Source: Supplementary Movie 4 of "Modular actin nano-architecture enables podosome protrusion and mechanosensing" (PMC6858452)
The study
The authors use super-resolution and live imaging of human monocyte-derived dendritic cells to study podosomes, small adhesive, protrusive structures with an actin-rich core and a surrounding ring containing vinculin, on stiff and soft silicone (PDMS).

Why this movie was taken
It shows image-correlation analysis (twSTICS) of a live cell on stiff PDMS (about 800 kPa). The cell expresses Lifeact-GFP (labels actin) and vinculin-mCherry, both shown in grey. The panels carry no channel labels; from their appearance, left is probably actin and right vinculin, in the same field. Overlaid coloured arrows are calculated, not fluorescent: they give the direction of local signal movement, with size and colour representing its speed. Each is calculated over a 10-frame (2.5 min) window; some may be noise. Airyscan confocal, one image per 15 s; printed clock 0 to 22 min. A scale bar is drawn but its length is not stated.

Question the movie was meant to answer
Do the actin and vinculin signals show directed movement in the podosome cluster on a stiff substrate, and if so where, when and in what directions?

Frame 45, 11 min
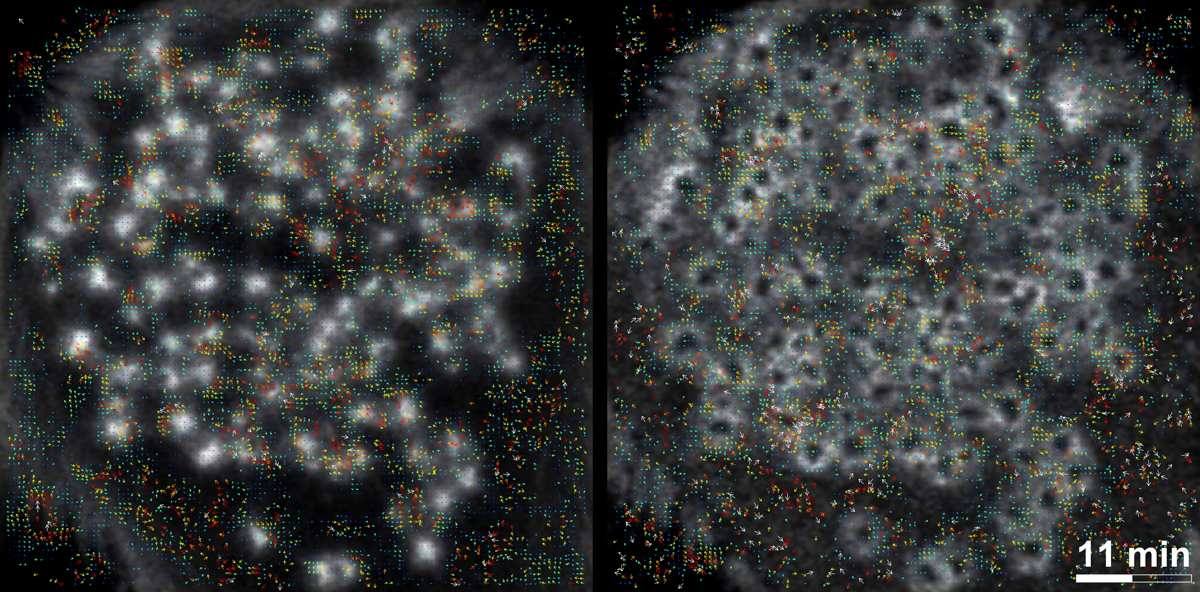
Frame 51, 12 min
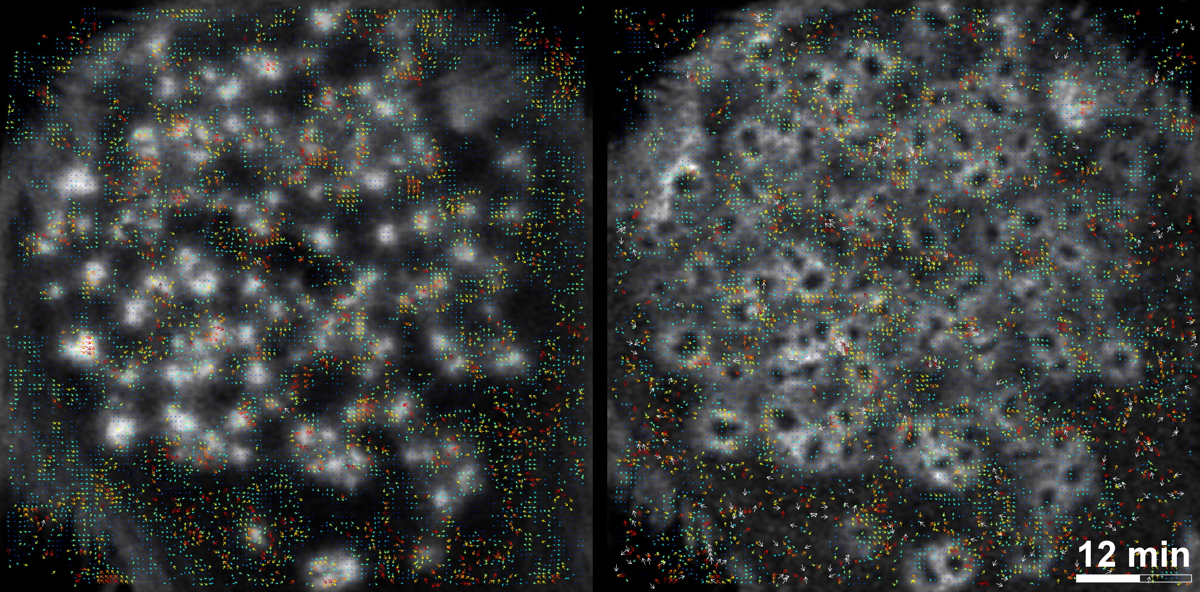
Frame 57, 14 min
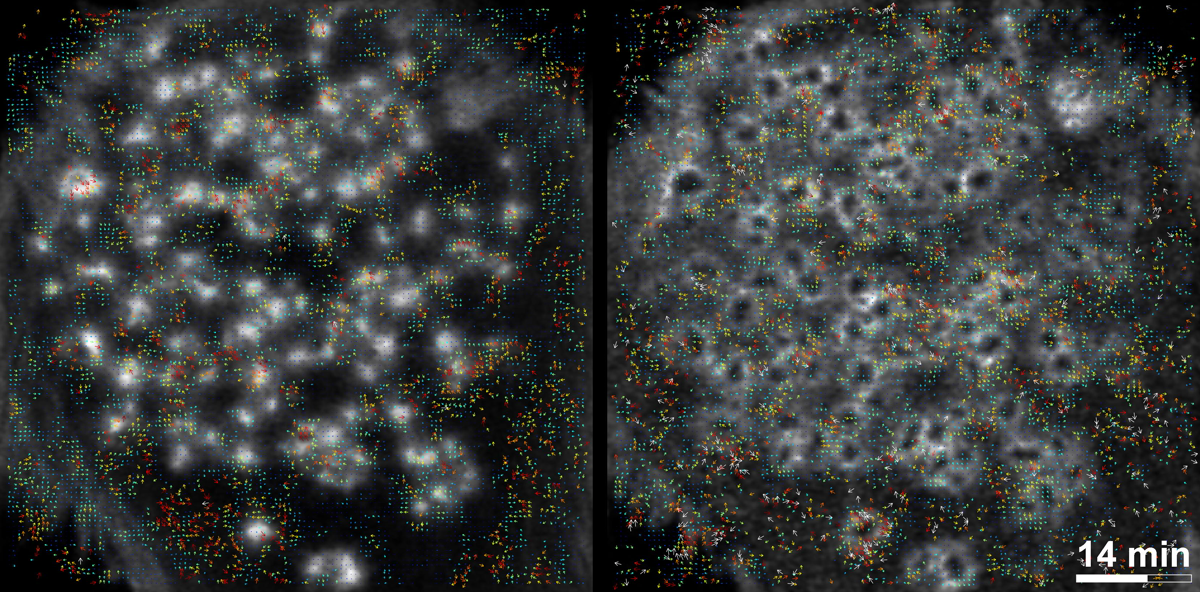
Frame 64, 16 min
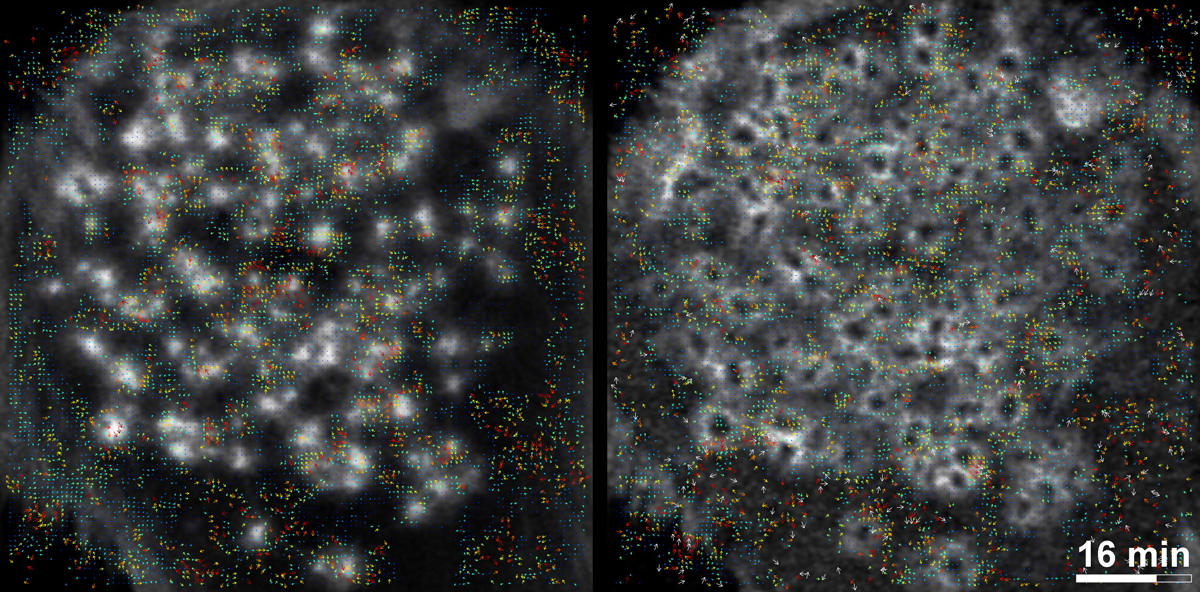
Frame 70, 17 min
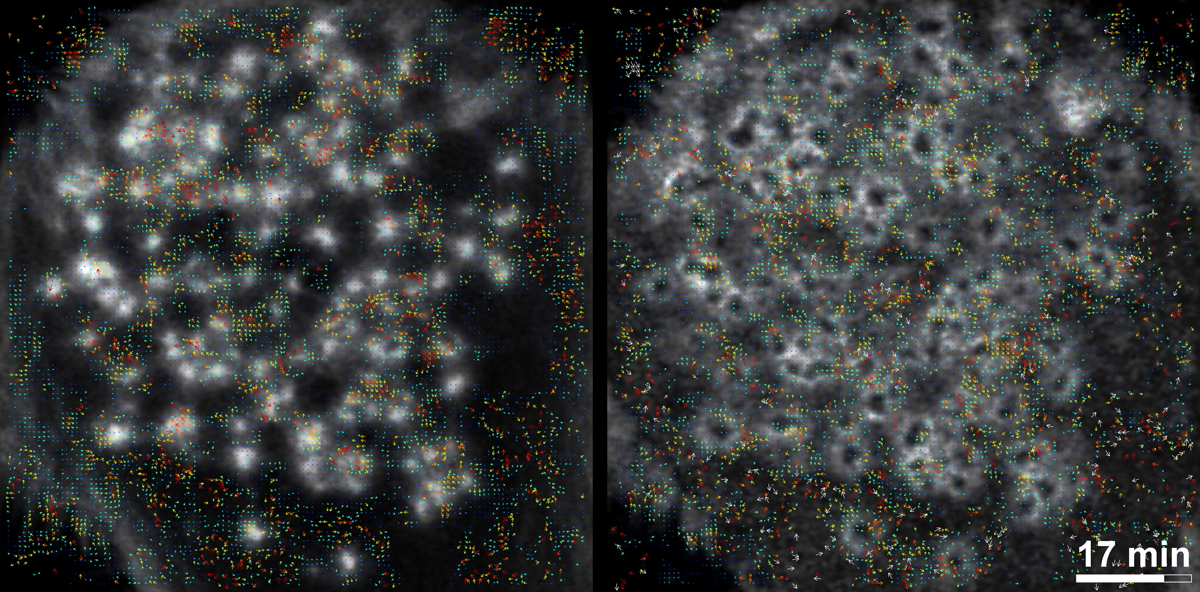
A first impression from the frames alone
A large compact actin core hollows into a doughnut that lasts more than a minute before breaking up. Seen: at about 12 min this core is solid and very bright. Around 13-14 min fast actin vectors cover it. By about 15-16 min the actin forms an annulus with a dim centre, and it then breaks into smaller pieces. The earlier notes describe cores only as growing, fading or splitting. Inference: actin may be lost from the centre while assembly continues at the periphery, as in an outward-moving ring, a small rosette or multi-way fission. Centre-first loss differs from uniform dimming and could give diverging apparent motion that is not transport. An alternative is several small cores arranged in a circle around an obstacle.

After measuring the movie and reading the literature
One big podosome core empties into a ring
In one dendritic cell a very large podosome lost actin from its middle first and formed a ring for two to three minutes, with the adhesion protein vinculin staying out of the hole, before it broke into smaller spots; shorter hollowings of the same kind were seen in one other cell, but most large podosomes did not do this.

Missing first: nothing here tests a mechanism. There is no z-stack, no marker of the two core modules and no perturbation. Two counts went against a general rule. Of 8 hollowings that could be sized, 2 still had several actin maxima 10 frames later. Of 69 large-core episodes, 5 were followed by a listed hollowing (a lower bound). I therefore do not claim that large cores generally hollow, or that hollowing generally produces fission.

What is seen is solid for one core. Supplementary Movie 2 is the same cell without arrows, offset by 5 frames. The large left-margin core is a single peak, then opens a dark interior that stays closed for 2.25-3 min. In the unsaturated main panel the centre falls from 200 to 75 and the ring only from 201 to 139, while ring radius about doubles. It then shows 3-4 maxima. Sharpness and mean actin elsewhere are steady.

Vinculin is the informative channel. A gap between separate podosomes should contain vinculin. This hole stays nearly as vinculin-poor as the solid core (58-70 against 52-60; surroundings 111-148) and fills only as the ring fragments. One footprint lost its central actin first. The surrounding vinculin also fell, which fits the coupled actin-vinculin oscillation the authors plot (Supp Fig 6) and keeps vertical retraction alive as a rival.

Two corrections to the first reading: the vectors do not diverge but point down-right, as the off-centre hole moves (by eye); and the event is not unique. The same site hollowed at f44-48 and f79-82, and four shorter soft-substrate events occur in one other cell. The strict test found none on soft. All 8 sized events began in the largest tenth of cores, but small cores could not reveal a hole.

Best reading: centre-first actin loss in an oversized core, then break-up; about 65% for this core. Vertical retraction and passive separation of fused cores are not excluded.

The source paper does not report it in the passages, Figs 6-7, Supp Figs 6, 10, 13, 14 or review file I read. The nearest paper opened describes large leading-edge macrophage podosomes as prone to fission (PMC5802837); dendritic-cell core splitting is also known. Left as new is only the short vinculin-free ring stage, in two cells and after a limited open-access search. It is a new case of a known kind.

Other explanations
Shares overlap, as causes may coexist.
1) Vertical retraction or tilt of a tall core through a fixed plane (about 20%). For: the authors attribute flows to vertical oscillation, actin and vinculin oscillate together (Supp Fig 6), and the surrounding vinculin falls as the core hollows. Against: the ring widens and global focus is steady. No z-data, so not excluded.
2) Passive separation of an unresolved fused group of cores (about 15%). For: lumpy rim and 3-4 later blobs. Against: a closed ring comes first and the hole is vinculin-poor for about 2 min. Not excluded at this resolution.
3) Separate small cores formed around an obstacle (about 8%). Against: one solid peak occupied the hole before, and the interior is vinculin-poor.
4) Expanding actin wave or rosette (about 5%). The ring stops near 0.4 um and arrows are not divergent.
5) Overlay, averaging, saturation or defocus (<2%). Excluded by arrow-free Movie 2, the unsaturated main panel and steady sharpness.

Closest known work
Nearest: PMC5802837 (opened; macrophages): large leading-edge precursor podosomes are more prone to growth and fission. Same: large peripheral core that breaks up. Differs: no hollow stage in the passages read.
PMC5062568 (opened; same group, DC twSTICS): splitting and merging, formation and dissolution of cores named as sources of lateral signal; no annular stage in passages read.
PMC10202956 (opened): height oscillations and radial waves across a cluster, not inside one core.
PMC9329332 (opened): hourglass core; podosomes dissolve and re-form in place, like the recurrence here.
PMC5765046 (opened): fission of rosettes made of many podosomes in Src fibroblasts.
PMC4370635 (opened): outward-expanding ventral actin rosettes in tumour cells.
PMC3551664 (abstract only): microglial podonut of many podosomes.
Left as new: only the brief vinculin-free ring stage of a single core, in two cells.

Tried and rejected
Actin-centroid and vinculin-void trackers drifted; replaced by hole filling and a hole-centred track. Strict census (>=4 frames, depth >=0.25): 2 qualifying events, both at this site, 0 on soft. Relaxed census (>=3 frames, depth >=0.15): 10 stiff and 4 soft, but by eye several stiff hits are gaps or dim edges, so I kept 4 stiff (3 of them at this site) and 4 soft; that selection was by eye. The f53 stiff hit had no sizeable prior core.
Claim 'hollowing leads to fission' dropped: >=2 maxima 10 frames on in 2 of 8 (this event and soft f64); soft f55 is ambiguous because its halves may leave the 12 px circle.
Claim 'large cores hollow' dropped: 5 of 69 top-5% episodes and 6 of 147 top-10% (3/79, 3/68); episode linking merges repeats and misses some events, so these are lower bounds.
Vector divergence rejected by eye only. Total actin conservation not measured reliably.

